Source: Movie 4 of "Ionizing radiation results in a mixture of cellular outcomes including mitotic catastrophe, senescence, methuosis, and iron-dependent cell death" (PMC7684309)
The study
The authors irradiate a panel of mouse cell lines with different doses of X-rays and examine, with several assays and inhibitors, how the cells respond.

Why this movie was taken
It is one of four time-lapse movies, one per cancer cell line, made to examine cell morphology after irradiation. It shows 71-7 cells, a lung adenocarcinoma line derived from K-Ras G12D, p53-/- mouse tumours, given a single dose of 20 Gy the day after seeding. Sytox Green was added 3 h after irradiation and the plate was placed in an Incucyte ZOOM at 37 °C. Single panel: phase contrast (grey) overlaid with Sytox Green (green), a dye that labels cells whose plasma membrane has become permeable. One image per hour; the printed clock runs from day 0, 0:00 to day 6, 15:00 (the methods say up to 4 days, the movie legend 6 days). Field 1.70 x 1.27 mm; scale bar 300 µm.

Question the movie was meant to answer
How do the shape, appearance and membrane integrity of these cells change, if at all, over the days after 20 Gy?

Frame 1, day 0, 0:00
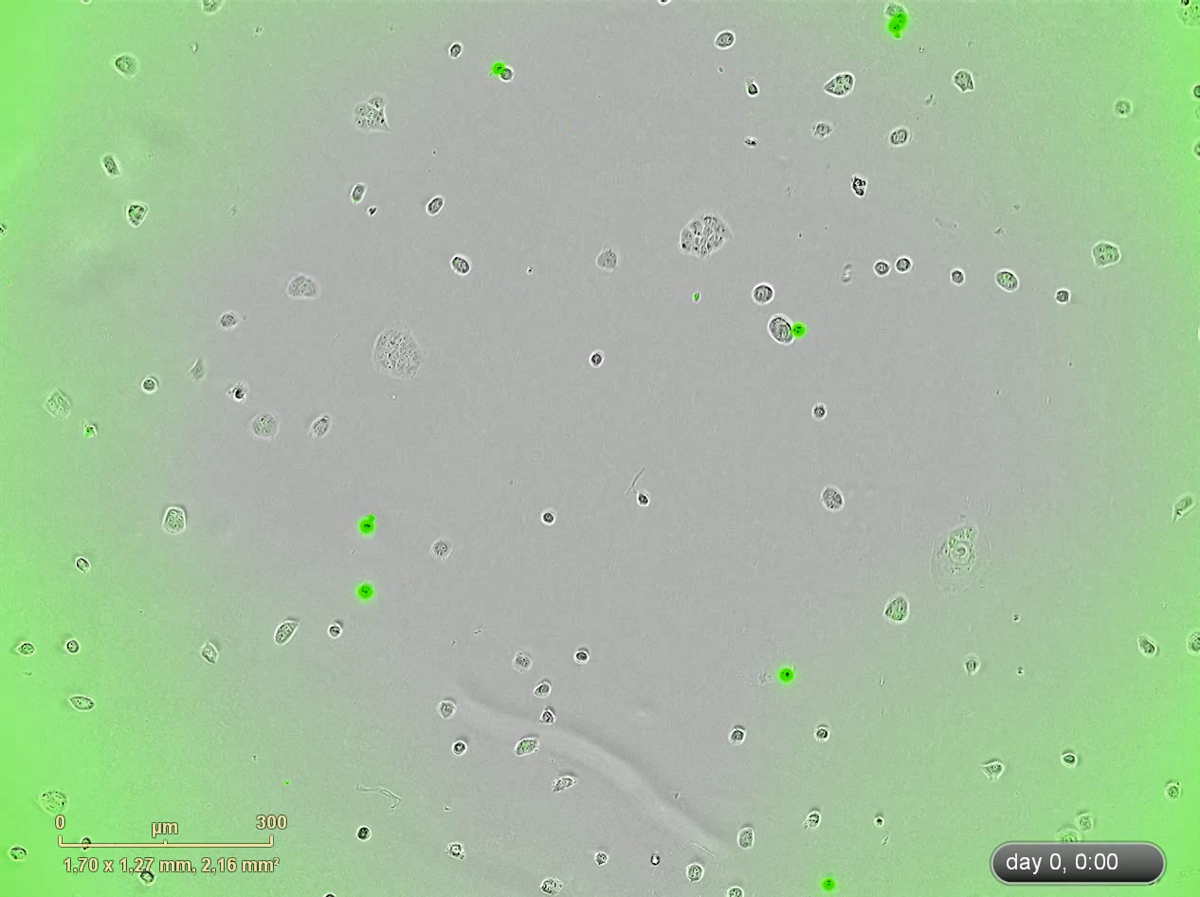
These are mouse lung adenocarcinoma cells driven by K-Ras G12D, which pushes growth and division, and lacking p53, which would normally turn DNA damage into a p21-dependent G1 arrest or apoptosis. In other cells, 20 Gy makes hundreds of DNA double-strand breaks per nucleus. Without p53, such cells rely mainly on ATM/ATR signalling to Chk1/Chk2, which holds them in G2. They may then repair the breaks, divide with damaged chromosomes, re-replicate without dividing, or die. The movie tests which outcome follows, and Sytox Green tells when a plasma membrane fails, because the dye enters only permeable cells and brightens on nucleic acid.

At the start, probably about three hours after irradiation, most cells are intact and exclude the dye. They sit sparsely, as small, rounded or partly spread single cells and as tight clumps, as expected a day after seeding. The broad granular patches, up to about 70 µm across, are mostly such clumps, with faint borders between their cells. One, low on the right, does contain a truly broad, thin cell with a single large nucleus, probably already large before the dose. Only a handful of compact bodies are Sytox-positive, more likely casualties of seeding or routine turnover than of radiation, though early radiation death cannot be excluded. The diffuse signal toward the field edges is uneven background, not permeable cells. So the DNA is presumably heavily damaged, while shape and membrane integrity show little of it yet.

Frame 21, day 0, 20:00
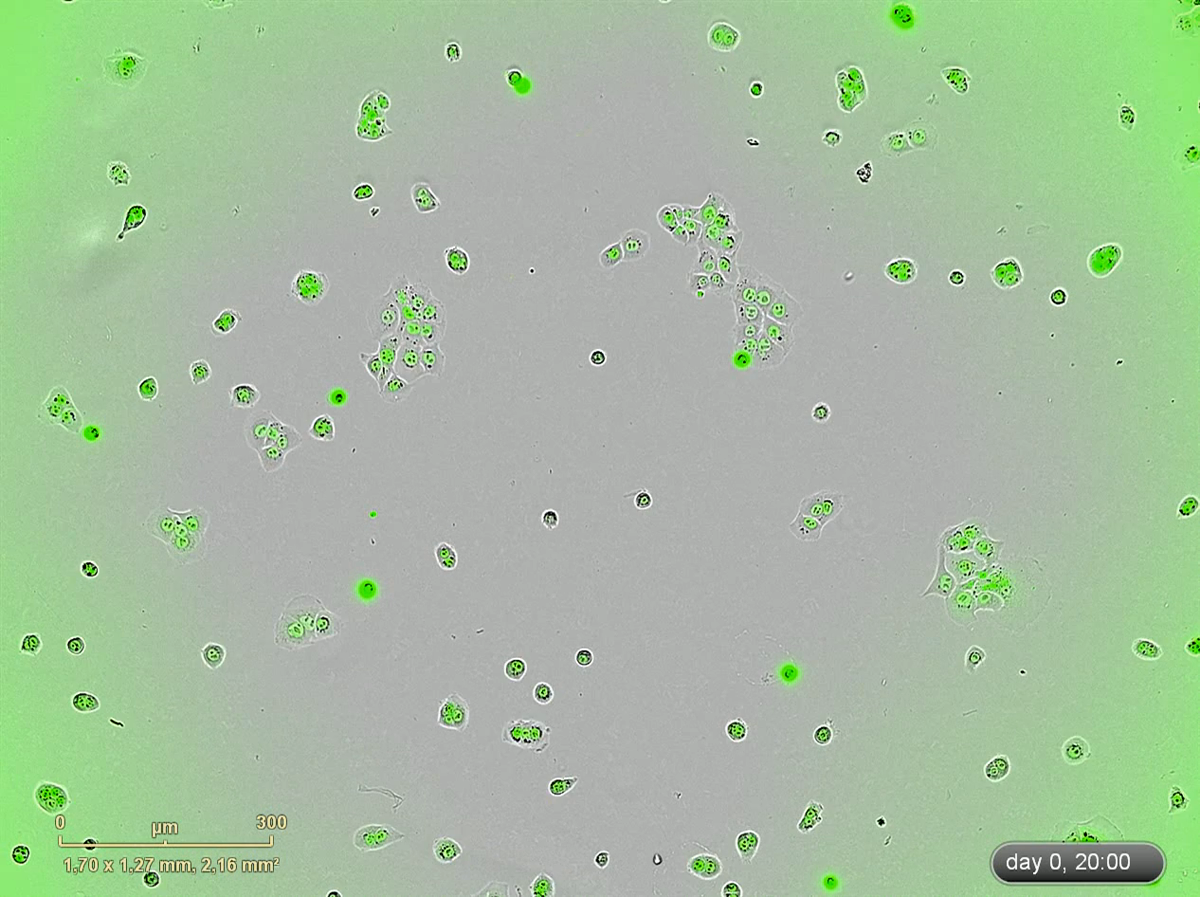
The cells spend these 20 hours attaching, flattening and settling into epithelial islands, with no wave of death. The upper clumps open into islands of about a dozen cells, and compact bodies loosen into several nucleated cells, one group stretching out to join the broad cell low on the right. Spreading of clumps left from seeding explains this without division: one body that becomes a pair shows two nuclei for ten hours before a border appears. Many isolated cells stay small and rounded.

The broad cell is the first to attempt mitosis, and it probably fails. It holds one nucleus of about 35 µm until 15:00, pulls in to a ball by 17:00, and by 18:00 has respread as one broad cell whose nucleus is replaced by irregular clumps of signal. That is what slippage from a damaged mitosis leaves, a multinucleated or micronucleated cell, although no chromosome marker confirms it.

Weak Sytox signal builds in most intact cells, and it lies in their nuclei, around dark nucleoli. The dye is therefore probably leaking in slowly and binding chromatin rather than flooding through ruptured membranes. It usefully outlines the nuclei, whose typical apparent width grows from about 14 to 18 µm between 10:00 and 20:00 as cells flatten. Intensely Sytox-positive, compact corpses remain few.

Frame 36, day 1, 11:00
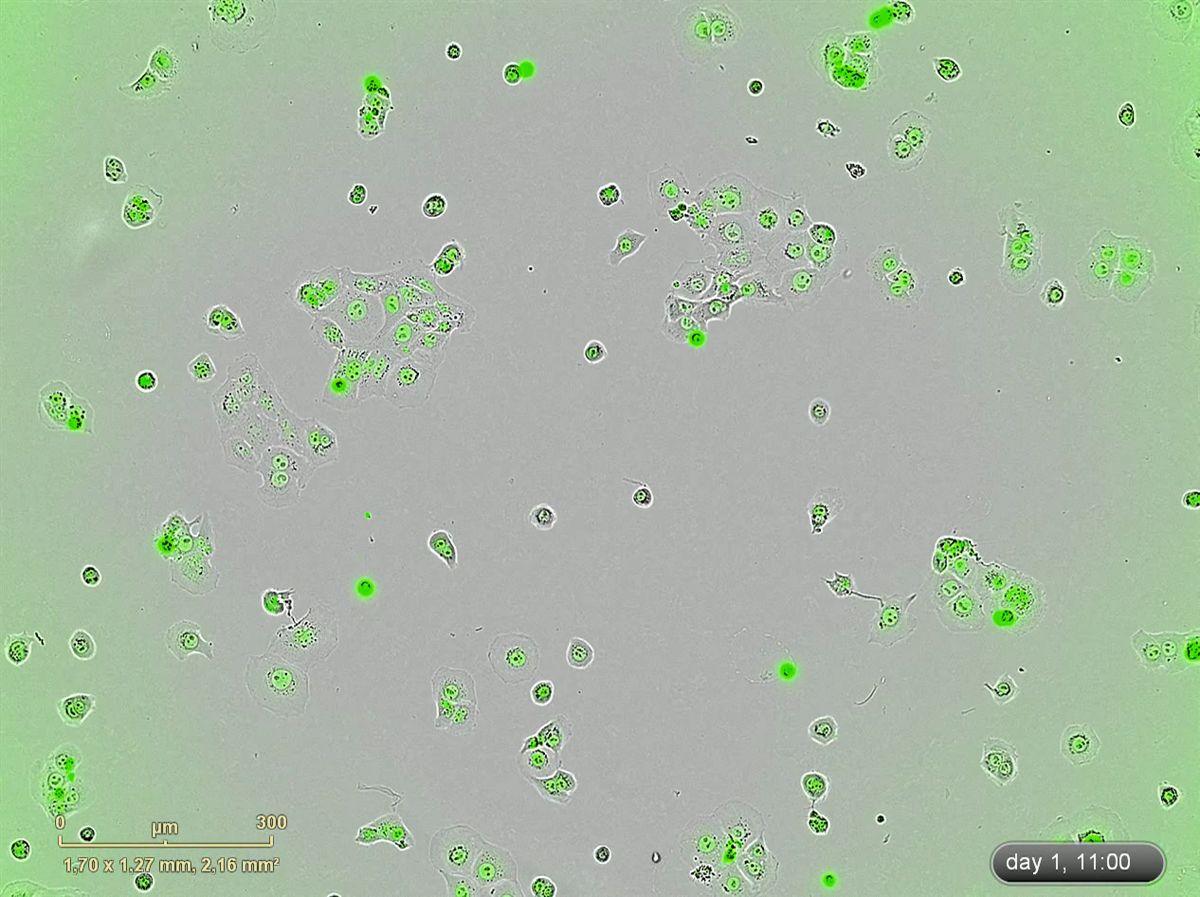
Surviving cells keep adhering, spreading and enlarging, while more of them round up, fail to divide cleanly and respread with broken nuclei. Several isolated cells and small groups flatten to 70 to 90 µm, and one nucleus in the lower-left trio widens from about 22 to 30 µm between 2:00 and 9:00. Flattening contributes, but this fits growth during a G2 hold.

The hold is now ending in some cells. In the small group below the left island, two cells contract at 9:00 with their nuclear signal condensed, cleave and bleb at 10:00, and by 11:00 have flattened into sheets with scattered nuclear specks and small extra nuclei. Cells on the upper-right island do the same from 3:00, and the trio's third cell respreads by 6:00 with a patchy nucleus. This is mitotic catastrophe, abnormal mitosis leaving micronuclei and uneven daughters; irradiated p53-mutant mouse fibroblasts are also prone to it [PMC1479380]. At 11:00 one of the trio is round with condensed signal.

Cells also remain motile: near the lower-right island a group of three breaks up, leaving two joined by a thin strand. The brightest intact clump, near the right edge, opens into four bordered cells whose signal is nuclear, so dye leakage rather than rupture fits. A few new intense Sytox-positive bodies appear on islands and one dark fragmented cell appears on the upper-right island, so death is still sporadic.

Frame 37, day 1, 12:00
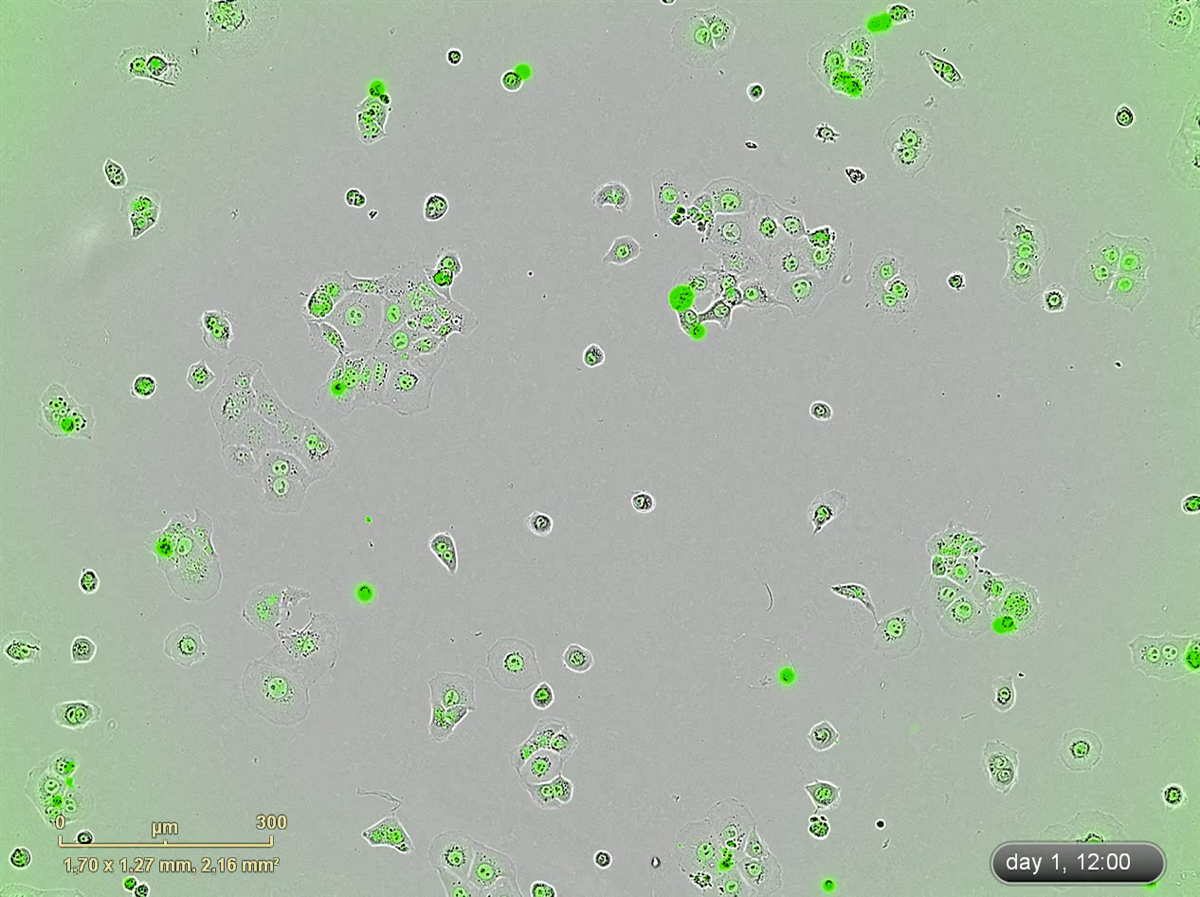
A cell at the lower-left corner of the upper-right island probably died within this hour by losing its plasma membrane. Where a bordered cell with intact outline sat, there is now a swollen round body, about 35 to 40 µm across, filled evenly with strong Sytox signal, and a gap has opened beside its neighbours. Swelling with abrupt permeability suits lytic death, either primary necrosis or the end stage of apoptosis, rather than a shrunken apoptotic corpse. An hourly frame cannot show what led up to it, and a drifting dead cell remains possible.

Elsewhere several cells are leaving failed mitoses. The round cell of the lower-left trio flattens, but its nucleus is now a scatter of specks and it leaves beside it a thin piece with no nuclear signal, as unequal cleavage would. The contracted cells at the top of the lower-right island open into a sheet with dispersed nuclear fragments. An isolated round cell left of the upper-right island spreads into a two-lobed crescent with two patches of signal. So rounding followed by flattening is not simple adhesion: the cells return to interphase shape without making two normal daughters, probably by slippage. The stretched cell near the lower-right island becomes a spindle, its thin strand shortening to a taper. Outright death remains a single-cell event in this hour.

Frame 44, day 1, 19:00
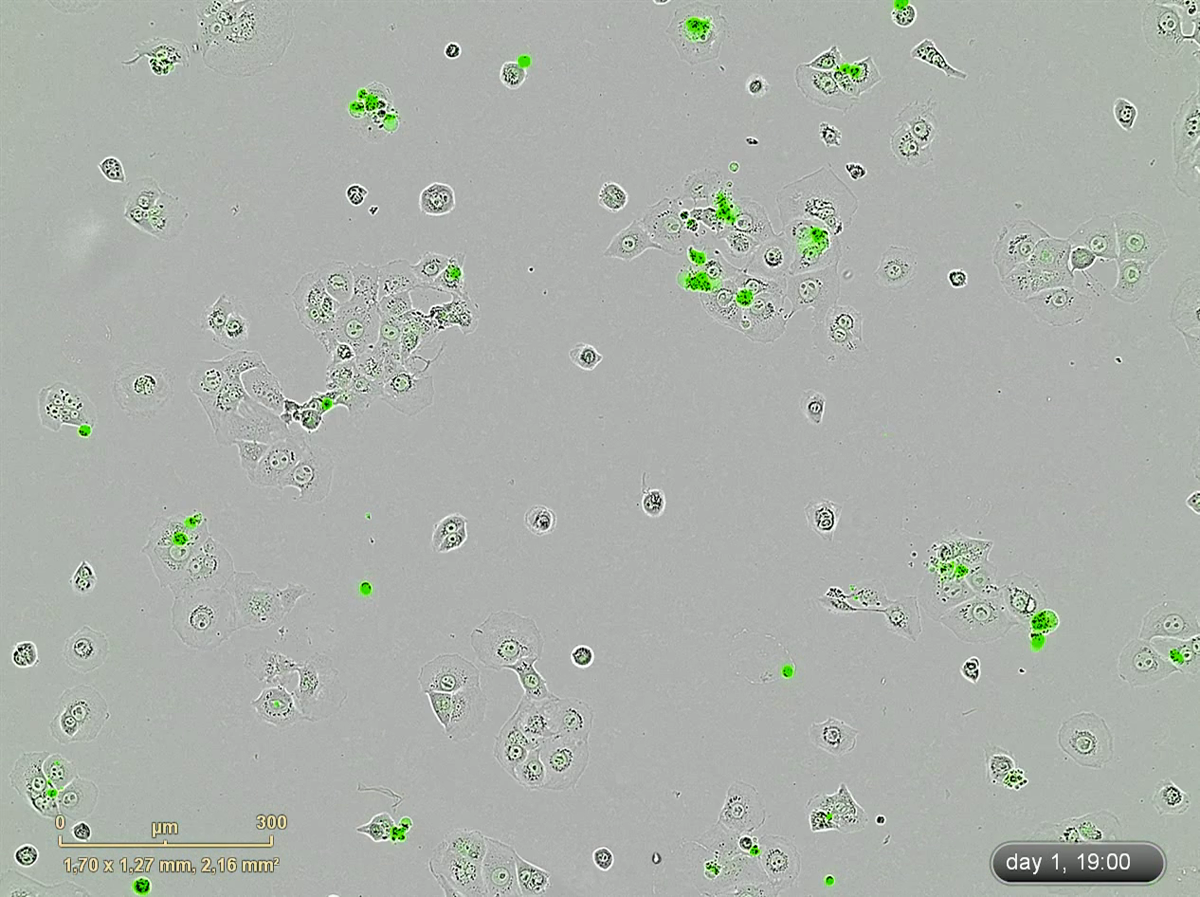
Failed mitosis now leads visibly to death. On the lower-right island, the broad cell that rounded up and respread with a broken nucleus on day 0 contracts into dark blebs by 13:00, about 20 hours later. It shrinks by 15:00, swells into a Sytox-positive balloon by 16:00 and collapses into a compact corpse. Blebbing before full permeability suggests apoptosis ending in secondary necrosis, so I now favour that route for the earlier swollen cell too, though its early stages went unseen. Cells at the lower edge of the upper-right island also bleb an hour before strong Sytox signal appears. Such death does not need p53; caspase activation after a damaged mitosis is likely but untested here.

More cells enter mitosis and come out abnormal. The broad cell below the lower-right spindle is round with condensed nuclear signal at 13:00, is cleaved into two uneven parts at 14:00, and soon carries several small nuclei. In the lower-left trio the patchy-nucleated cell rounds at 15:00 and respreads as lobes joined by strands, while its last neighbour with one intact nucleus rounds, signal condensed, at 19:00. Other survivors keep spreading, one on the lower-right island to about 110 µm.

The weak nuclear signal fades by more than half in a cell that stays intact, as the background fades too, confirming that it did not mark rupture.

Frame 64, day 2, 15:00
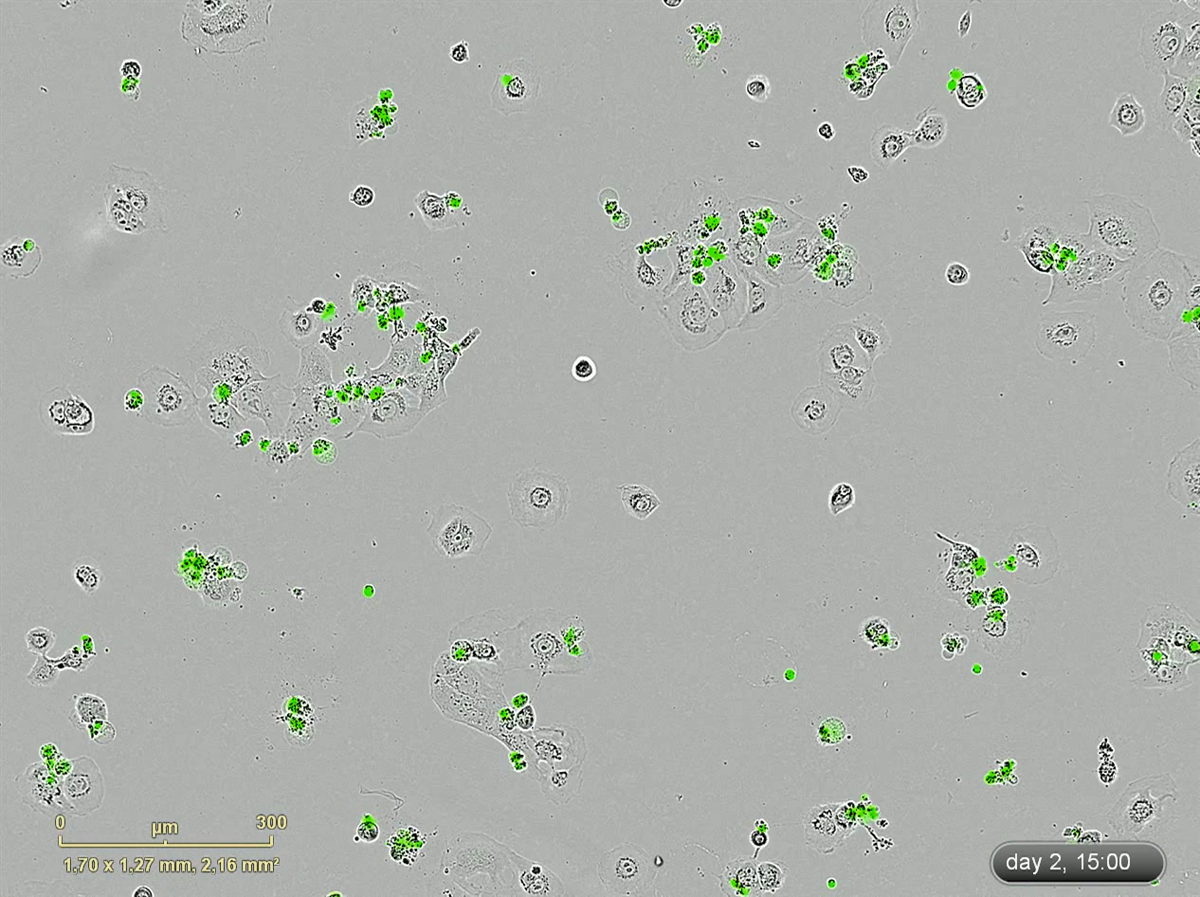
Death has changed from scattered losses to attrition across the culture, and it follows the wave of abnormal mitoses. The trio cell that rounded at 19:00 respreads as a ring of connected lobes with no single nucleus; one part breaks into dark blebs by day 2, 1:00 and takes up Sytox by 3:00. The round cell left of the upper-right island, which left mitosis two-lobed, stays round for most of a day, splits by 9:00, and ends as Sytox-positive bodies with clear balloons. It is isolated, so contact with dying neighbours is not required. The left island, now rich in granular cells without a clear single nucleus, fragments over many hours rather than lysing together: its cells contract into dark, dye-excluding blebs, and Sytox-positive bodies follow at the same sites. This repeated order strengthens the case for mitotic catastrophe leading to apoptosis and secondary necrosis, though caspases are not shown.

Other survivors keep enlarging with prominent nuclei. Isolated cells flatten to 85 to 90 µm, and some on the upper-right island reach roughly 120 µm. Growth without division, perhaps with re-replication, is plausible, but DNA content is unmeasured. Between the islands, a thin cell about 70 µm wide at 14:00 has become a compact dye-excluding ball by 15:00, probably entering mitosis.

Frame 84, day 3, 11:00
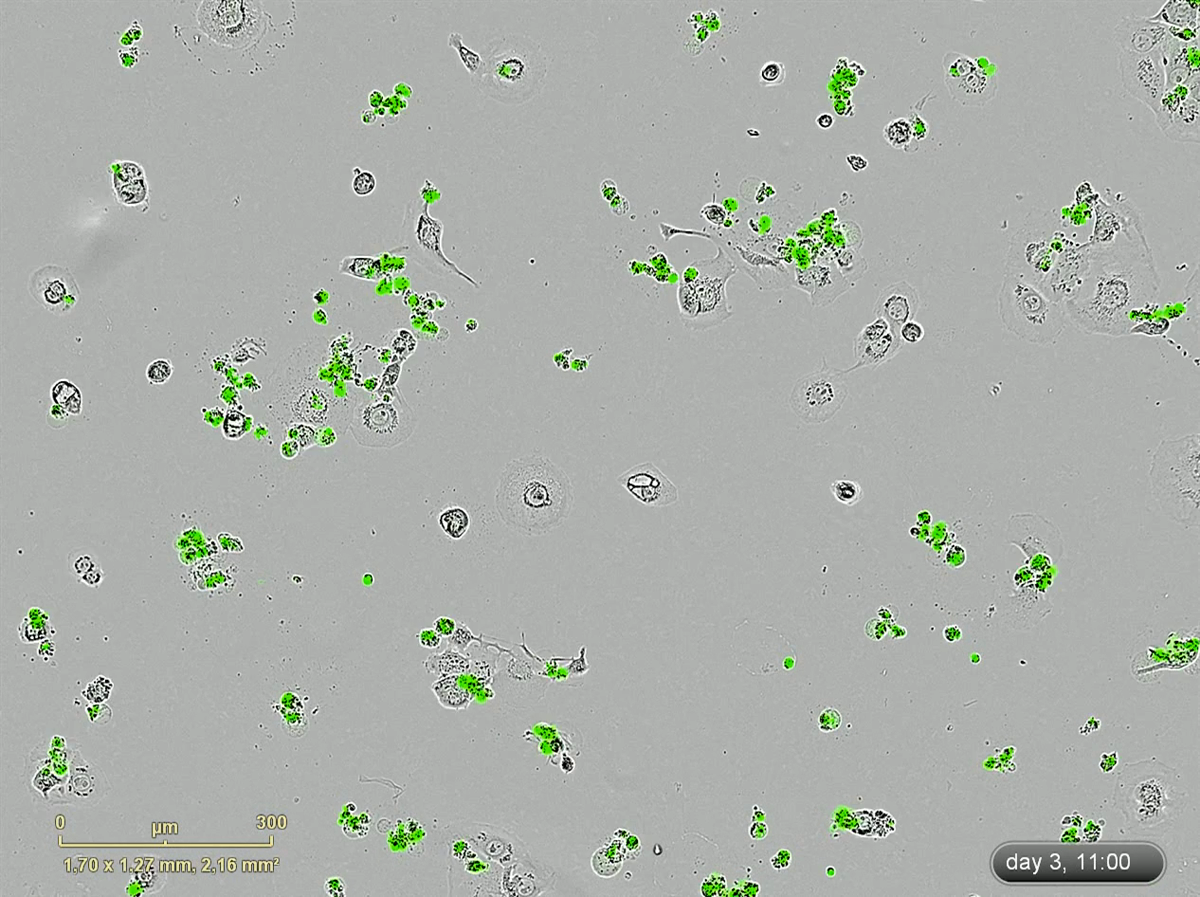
The culture is now losing cells faster than it replaces them. Contraction and death have broken the left island into separate clusters of Sytox-positive bodies with a few survivors, and the curved sheet below it has mostly collapsed. As neighbours die, survivors at island edges become spindles with long, thin processes, probably by crawling away while old adhesions hold.

The rounded cell between the islands shows the link from failed division to death in one sequence. By 16:00 it is cleaved into two unequal lobes, by 20:00 it has partly respread beside several pieces and thin tails, at 23:00 one part takes up Sytox, and by day 3, 1:00 both parts have. Unequal cleavage after damage, then death within about ten hours, fits mitotic catastrophe, although chromosomes are not labelled.

Some survivors still grow: an isolated central cell widens from about 85 to 110 µm with one nucleus. Its left neighbour has just rounded up, and the one to the right has swelled large clear vacuoles since about 8:00, perhaps from stress or fluid uptake. Left of the left island, a broad cell met a Sytox-positive corpse and carried it for half a day. It rounded and respread once with the corpse attached, its clear nucleus replaced by scattered granules, then rounded again without it. Engulfment or mere attachment could explain the carrying; loss of the corpse favours attachment.

